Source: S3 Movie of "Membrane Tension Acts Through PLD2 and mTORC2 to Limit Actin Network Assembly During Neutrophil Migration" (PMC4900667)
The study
The authors use neutrophil-like differentiated human HL-60 cells to ask how plasma membrane tension and actin assembly are linked during polarity and migration, combining tension measurements, osmotic shock, cell stretching, shRNA knockdown and modelling.

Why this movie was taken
It shows cells stably expressing an shRNA against Rictor, an essential component of the mTORC2 complex; separate movies show control (nonsense shRNA) and PLD2 shRNA cells. The cells express Hem1-GFP, a subunit of the WAVE2 complex, which promotes actin nucleation; brighter signal means more Hem1 near the basal membrane. Cells were plated on fibronectin-coated glass with the chemoattractant fMLP (100 nM) and imaged by TIRF with a 60x objective. Single grayscale panel, several cells in the field. The printed clock (minutes:seconds) runs from 00:00 to 09:05; the interval is probably about 5 s (inferred from the frame count). Scale bar 10 µm. No osmotic shock is mentioned for this movie.

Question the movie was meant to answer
Where is the WAVE2 complex found at the basal membrane of Rictor-knockdown cells, how much of the cell does it cover, and how does this change over time?

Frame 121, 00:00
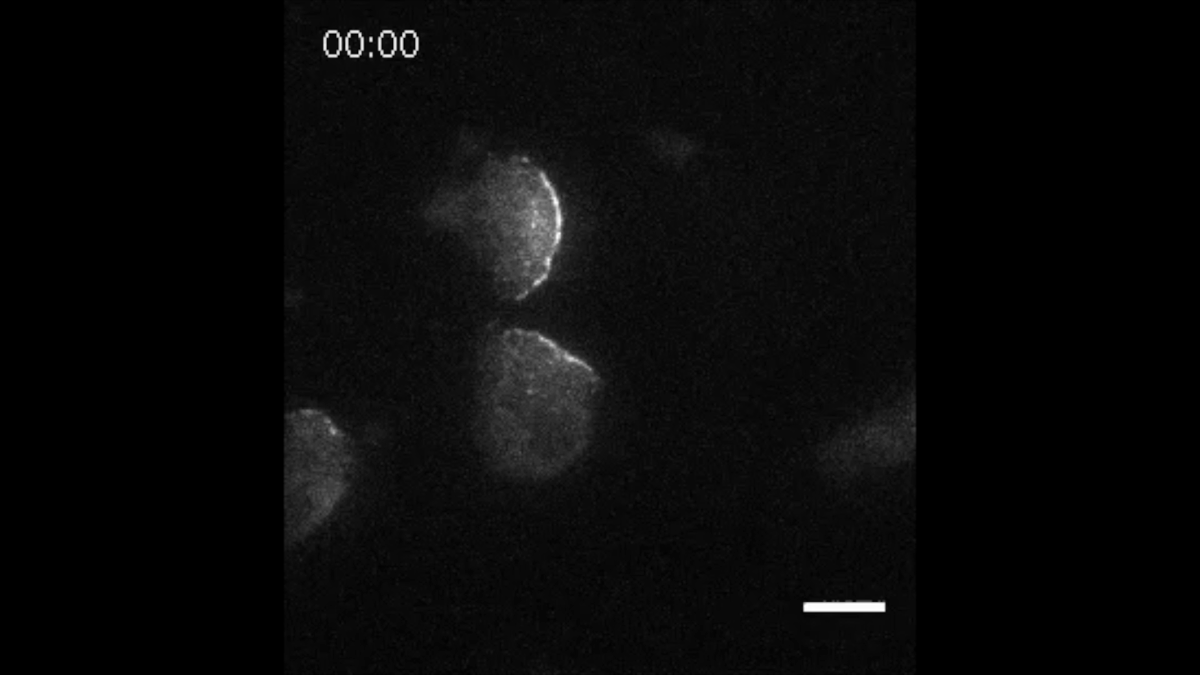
These neutrophil-like HL-60 cells crawl by building a sheet of branched actin at one end. At that front, active Rac recruits the WAVE2 complex, whose Hem1 subunit carries GFP here, and WAVE2 switches on Arp2/3 to nucleate actin that pushes the membrane forward. In neutrophils, earlier work showed that the stretched membrane's tension helps keep a single front by suppressing actin assembly elsewhere. fMLP supplies the polarising stimulus, through its receptor, and fibronectin the adhesive surface. The knockdown depletes Rictor and so should weaken mTORC2, testing whether this complex helps limit WAVE2 recruitment; if it does, Hem1 should spread over more of the membrane or form extra fronts.

At the start, the cells are still polarised. The upper cell concentrates Hem1 in a thin, nearly continuous arc roughly 18 µm long around its convex front, with scattered puncta behind it, while its narrow rear fades, probably because it sits farther from the glass. Its neighbour holds a shorter, weaker band along one side of a rounder footprint, and a third cell, partly out of view, shows only a small edge patch. Reduced Rictor therefore does not abolish WAVE2 recruitment or polarity here, but whether these fronts are abnormally broad or unstable needs time and the control movie.

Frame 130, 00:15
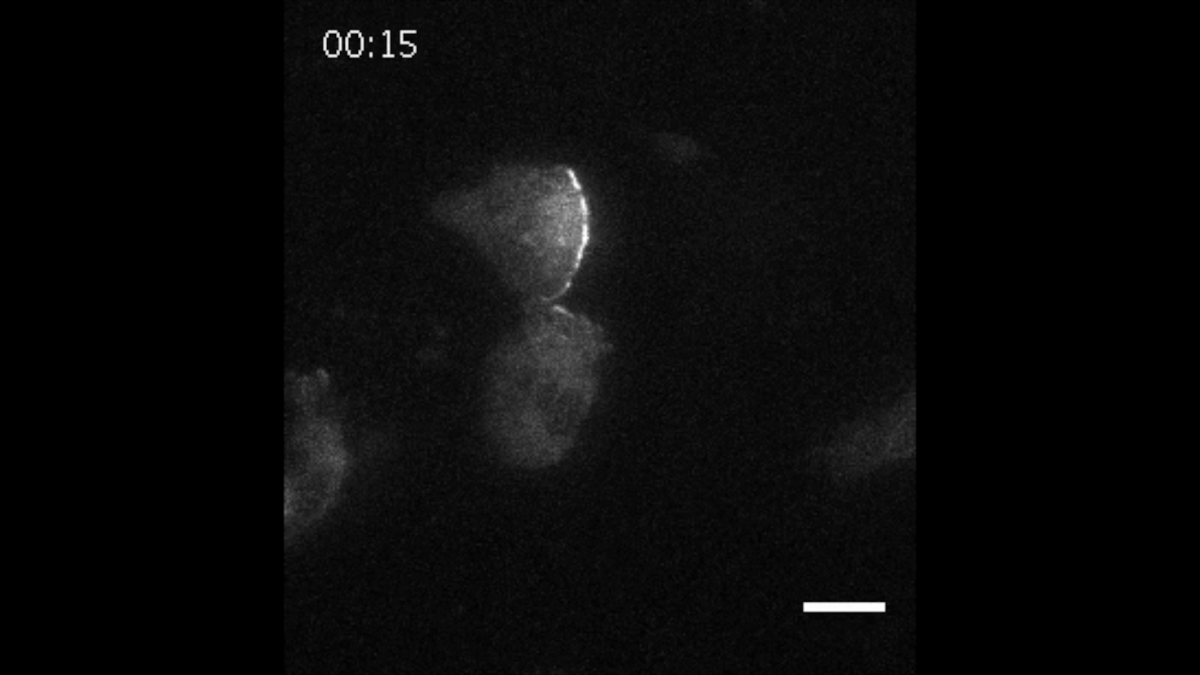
The upper cell keeps its single front working: WAVE2 stays at the edge as the edge moves, as expected if Arp2/3-driven actin growth keeps pushing the membrane. Its Hem1 arc advances about 3.5 µm in 15 s (roughly 13 µm/min) without spreading to the sides or rear. The tail advances only about 1 µm, so the cell lengthens; rear contraction or detachment probably lags behind protrusion.

The lower cell also advances, about 3 µm, until its front meets the upper cell's flank. Its Hem1 band persists to 00:10, then by 00:15 shrinks to a short remnant near the contact. Contact may have blocked protrusion or weakened Rac signalling, but WAVE2 can also turn over spontaneously, or the edge may have lifted out of the TIRF field. The third cell loses its edge patch yet extends an irregular lobe. So far these Rictor-depleted cells show fronts that differ in stability, not Hem1 spreading around the cell.

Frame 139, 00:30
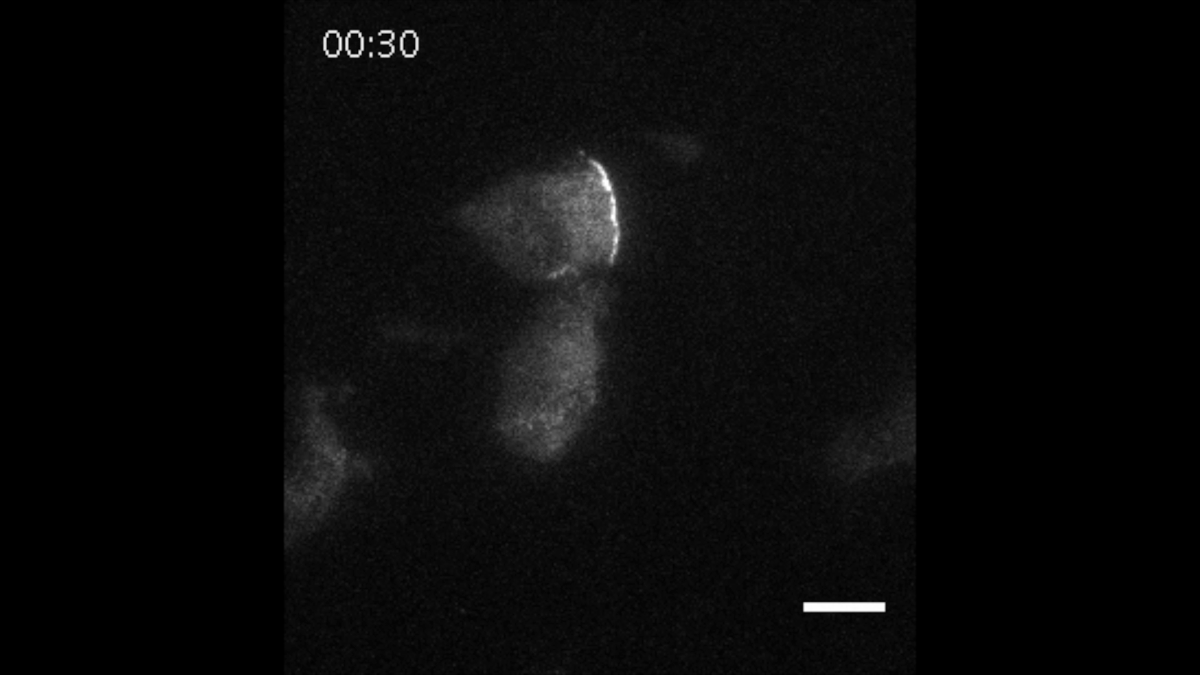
The upper cell trims its front where its neighbour touches it and keeps driving the free part. By 00:20 Hem1 has left the contact-side end of the arc, cutting it from roughly 18 to 13 µm, and it does not refill; the rest stays strong and advances nearly 4 µm in 15 s. The tail now follows by about 2.5 µm, so rear retraction is beginning to catch up.

The lower cell's fading band was not a lasting loss, as my last note allowed: Hem1 re-forms along the contact at 00:20–00:25, about 7 µm long, and the cell pushes a narrow lobe forward, becoming more elongated. By 00:30 only a short strip remains at the interface, and which cell owns it is unclear. Contact thus does not simply switch WAVE2 off. Mechanical obstruction, local loss of Rac activity or membrane lifting from the glass could each explain the upper cell's trimming.

The upper cell keeps its rear unenriched, but the lower cell gains a streaky band of Hem1 across the underside of its rear by 00:30. Its texture suggests WAVE2 recruitment away from the front, though closer apposition to the glass probably contributes, and the rear edge does not yet protrude.

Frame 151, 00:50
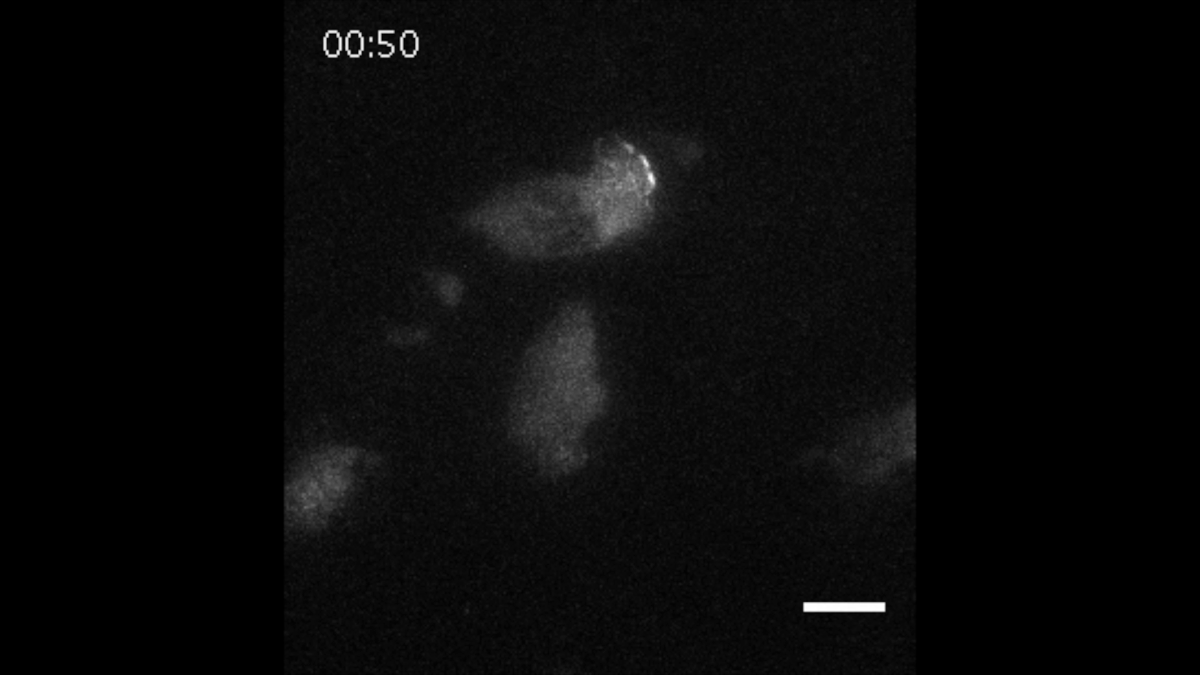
The upper cell concentrates its protrusion on the side of its front farthest from its neighbour and steers away. Its Hem1 arc is still nearly full at 00:35, then loses WAVE2 from the contact-side end, leaving about 7 µm strongly labelled at 00:50. That edge keeps its pace (about 4.5 µm in 20 s), so a shorter WAVE2 arc still supports fast protrusion, presumably through Arp2/3. The tail follows by only about 1 µm, and the cell becomes long and narrow. Its front basal membrane now looks brighter than its rear, from closer apposition or more Hem1.

The cells separate as the lower one withdraws its lobe about 3 µm. The contact strip persists to 00:40, staying with the upper cell's flank as the gap opens, then vanishes. It was probably the upper cell's brief second WAVE2 site, though a thin lobe of the lower cell tucked beneath could also explain it.

The lower cell now has no clear front. The streaky Hem1 beneath its rear peaks at 00:35–00:40 and loses its structure by 00:45, while that end extends slightly, perhaps starting a reversal that WAVE2 has so far not sustained.

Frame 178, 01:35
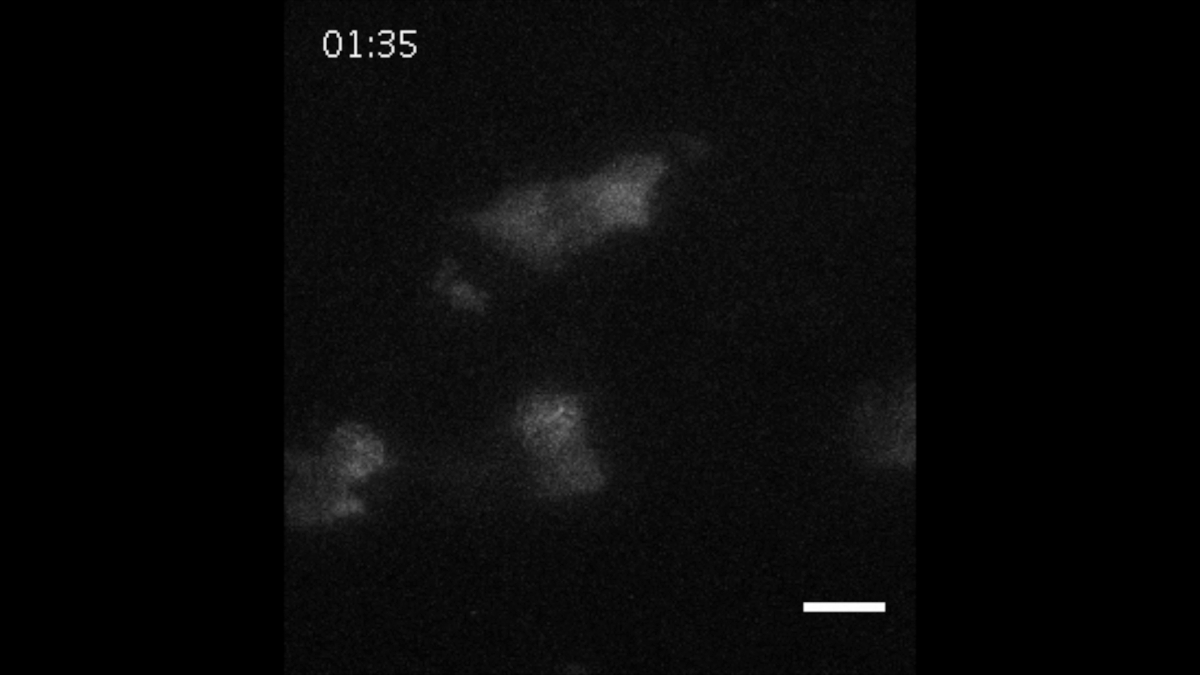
The upper cell loses its leading WAVE2 site, and protrusion stops with it. Its Hem1 arc briefly refills to about 10 µm at 00:55, then narrows to roughly 4–5 µm at 01:10 as the front reaches a faint object ahead, perhaps another cell, and is gone by 01:20. The tip, having advanced about 5 µm, pulls back roughly 5 µm by 01:35, consistent with lost actin pushing; the tail hardly moves. A weak Hem1 cluster on its flank at 01:20 fades without building a new front.

The lower cell withdraws its old front about 11 µm, while its opposite end extends about 3 µm by 01:20 with only stray Hem1 puncta, and then stops, so the reversal I suggested has little support. At 01:35 streaky Hem1 instead reappears beneath the withdrawn end, through new recruitment or membrane settling onto glass.

The partly visible third cell pushes out two lobes from about 01:25. The larger already carries Hem1 puncta around its rim at 01:30, while the smaller is only brighter overall. They may be competing fronts. Weakened restraint after Rictor loss could produce this, but a cell in the companion control movie also appears to carry Hem1 at two ends at once, so it is weak evidence for a knockdown effect.

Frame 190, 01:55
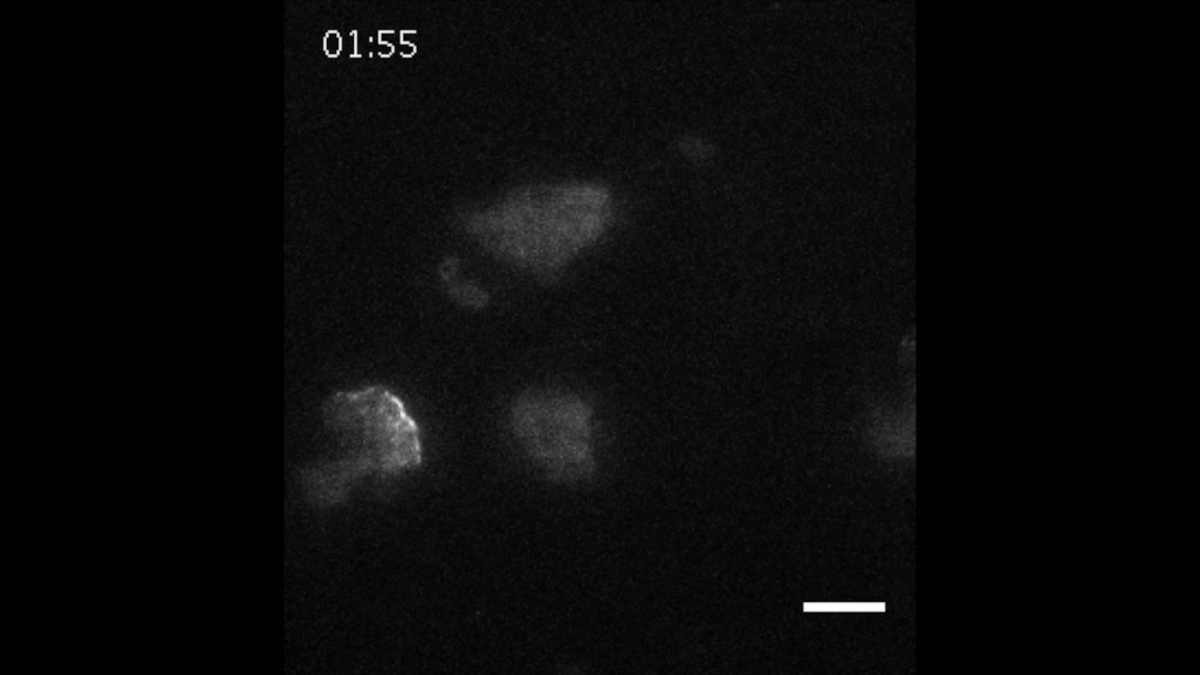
The third cell settles on one dominant front. The Hem1 puncta on its larger lobe spread around the rim by 01:40 and join into an almost continuous arc about 16 µm long by 01:50–01:55, while that edge advances roughly 6 µm in 20 s. The smaller lobe dims and merges into the cell body by about 01:45. This fits positive feedback through Rac, WAVE2 and actin at the winning site, with tension or competition for shared components silencing the loser. This Rictor-depleted cell can therefore still select a front, which argues against the two lobes meaning lost restraint.

The other two cells stay without a front. The upper cell's former tip retracts about 8 µm further while its tail stays put, so it shortens and its signal evens out, probably by contraction without opposing actin growth. The lower cell's streaky Hem1 fades by 01:45 and it becomes more compact, so that patch did not seed a front.

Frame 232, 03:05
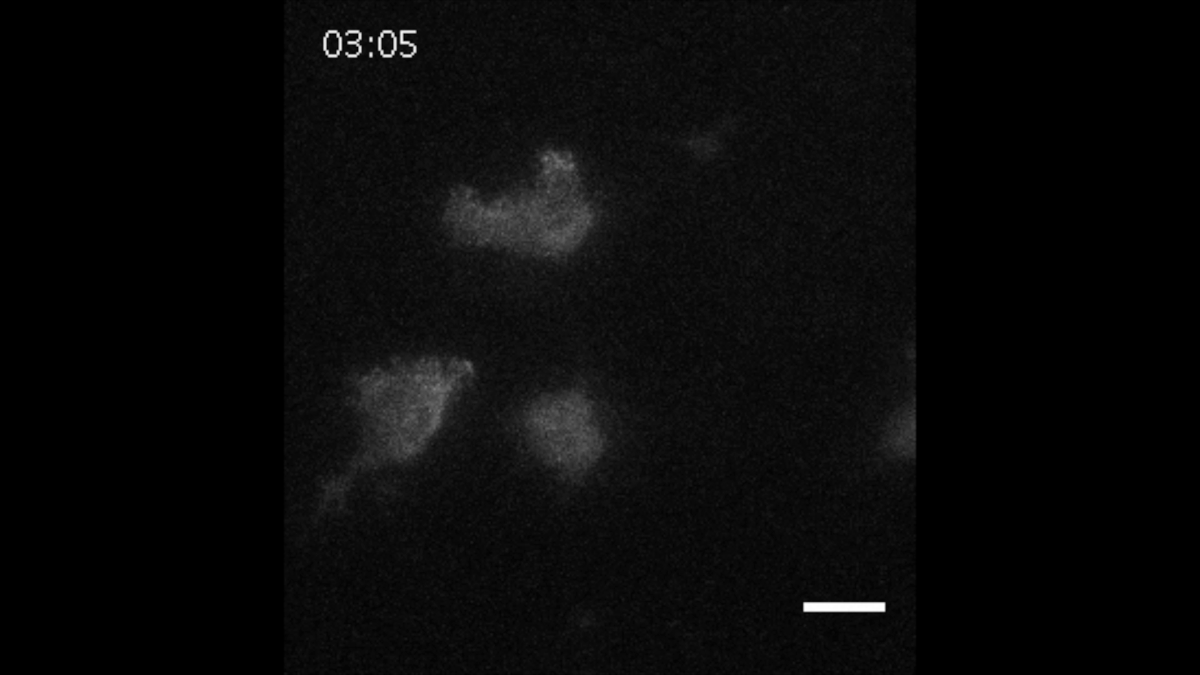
The third cell, which had just settled on one front, loses it as it meets the lower cell. Its Hem1 arc smooths at 02:05, shrinks to about 7 µm by 02:15 after the edge advances roughly 4 µm, and is gone by 02:30. What follows is patchier: a small lobe forms at one corner and shrinks back, Hem1 speckles spread beneath the front half at 02:50, and by 03:05 weak puncta line a ragged edge with a corner lobe again. WAVE2 is probably still being recruited, but too diffusely to rebuild a coherent sheet, while a thin tail stays attached behind.

The lower cell pushes a tapering process about 7 µm toward it without a Hem1 rim, so this extension needs no visible WAVE2 front. The process reaches the third cell's edge at about 02:20, as that cell's last strip of rim breaks up, then withdraws from about 02:45. Contact inhibition is possible, but the arc was already shrinking before they touched.

The upper cell shows brief Hem1 puncta at its tail tip and one corner at 02:20, neither of which lasts. After about 90 s without a front, it extends a new lobe about 4 µm, with Hem1 puncta at its tip, plus a smaller bump at its other end. Such multiple weak sites could reflect loosened restraint after Rictor loss, though control cells can also start more than one site.

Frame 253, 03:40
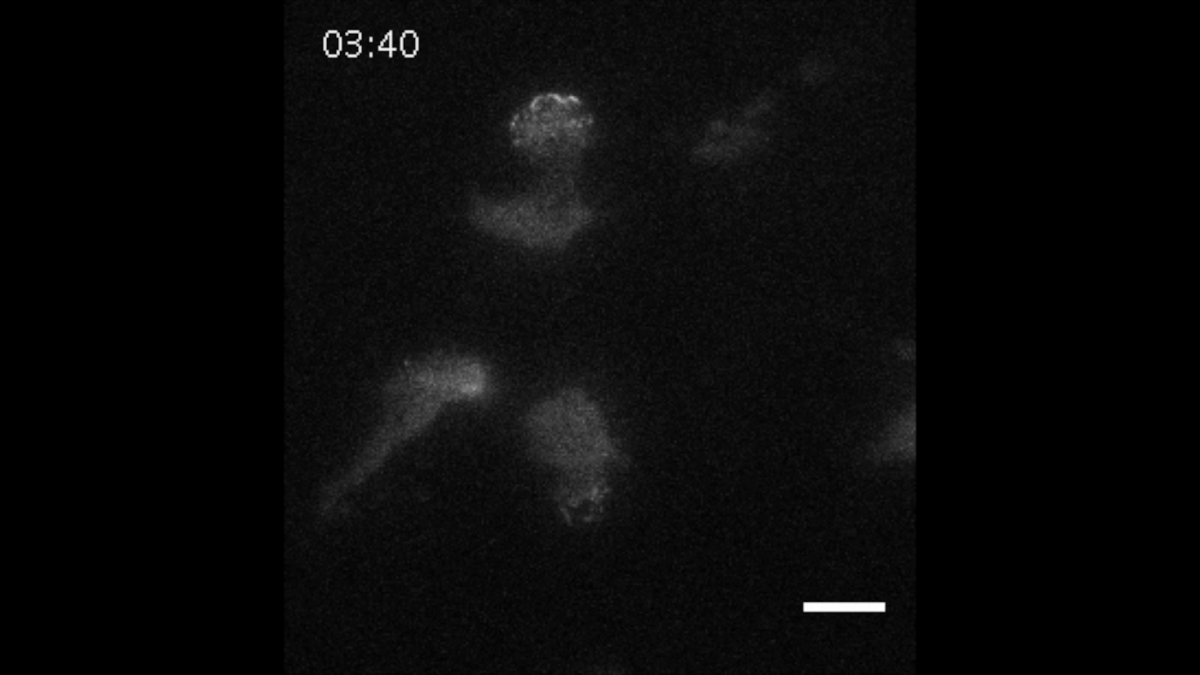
The upper cell turns one of its two weak sites into a true front. Hem1 puncta on the larger lobe join into a continuous rim by 03:25, and the tip advances about 7 µm in 35 s (roughly 12 µm/min, near its earlier pace) while the lobe widens from about 5 to 10 µm. The smaller bump briefly gains Hem1 at 03:10, then fades and withdraws by 03:40, as expected if the winning front suppresses its rival through tension or competition for shared components. This weakens my reading of the two sites as loosened restraint. By 03:40 Hem1 also speckles the lobe's underside, yet the body stays unenriched, joined by a narrow neck.

The lower cell, long without a front, pushes out a lobe about 5 µm away from its neighbours, with Hem1 puncta at its tip by 03:40.

The third cell narrows onto a long tail. Its rim puncta give way to a diffuse bright patch at one corner, which advances only about 2 µm; thicker or closer-apposed cytoplasm could explain it as well as WAVE2 recruitment.

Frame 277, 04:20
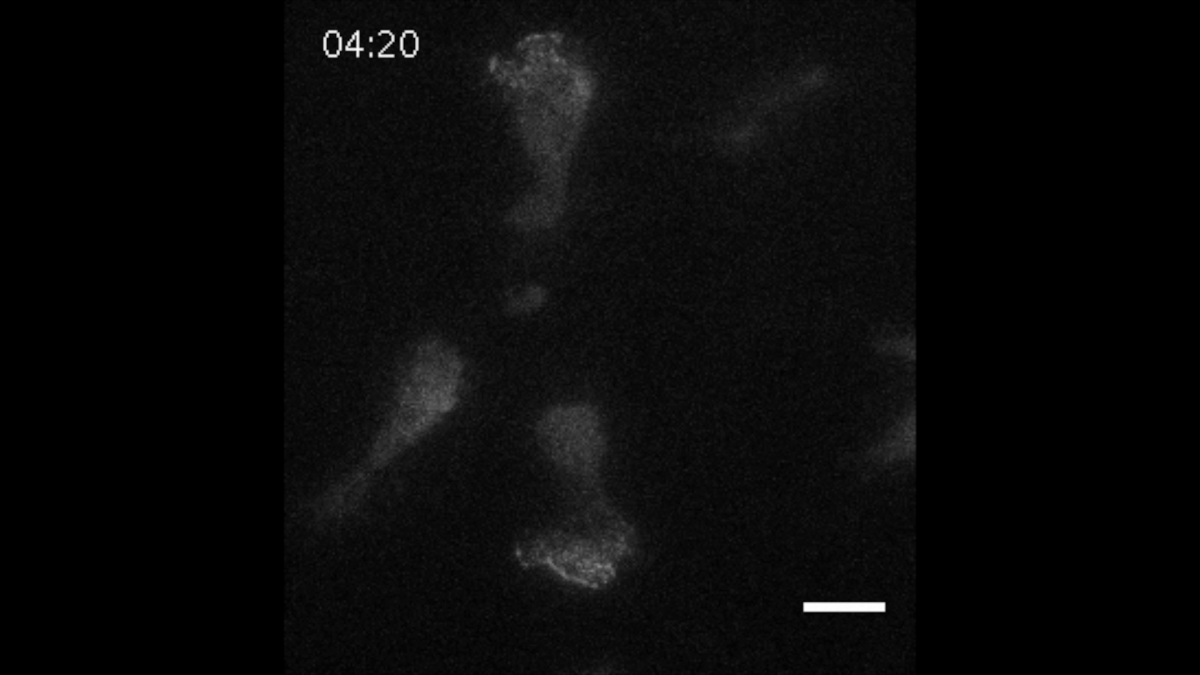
The lower cell now builds the second strong front in the field, turning a narrow, punctate lobe into a broad lamella. Its Hem1 puncta cluster at the tip by 03:50, and a thin rim forms along one side by 04:00. By 04:20 a bright but uneven rim, with speckles beneath, spans a front that has spread from about 6 to 14 µm. The edge advances nearly 8 µm in 40 s, while the unenriched body barely follows and a thin neck forms between them.

The upper cell keeps pace, advancing about 7.5 µm, and its rear body shrinks as the front fills, presumably as contraction drives cytoplasm through the neck. Its smooth arc becomes ragged by 04:20, with puncta at one corner, so WAVE2 organisation is loosening before protrusion fails.

The third cell's corner patch dims by 04:00 and the corner retracts, favouring thicker or closer-apposed cytoplasm over productive WAVE2 recruitment. Puncta at its rim at 04:05 fade quickly. All three cells still confine Hem1 to one end despite Rictor depletion.

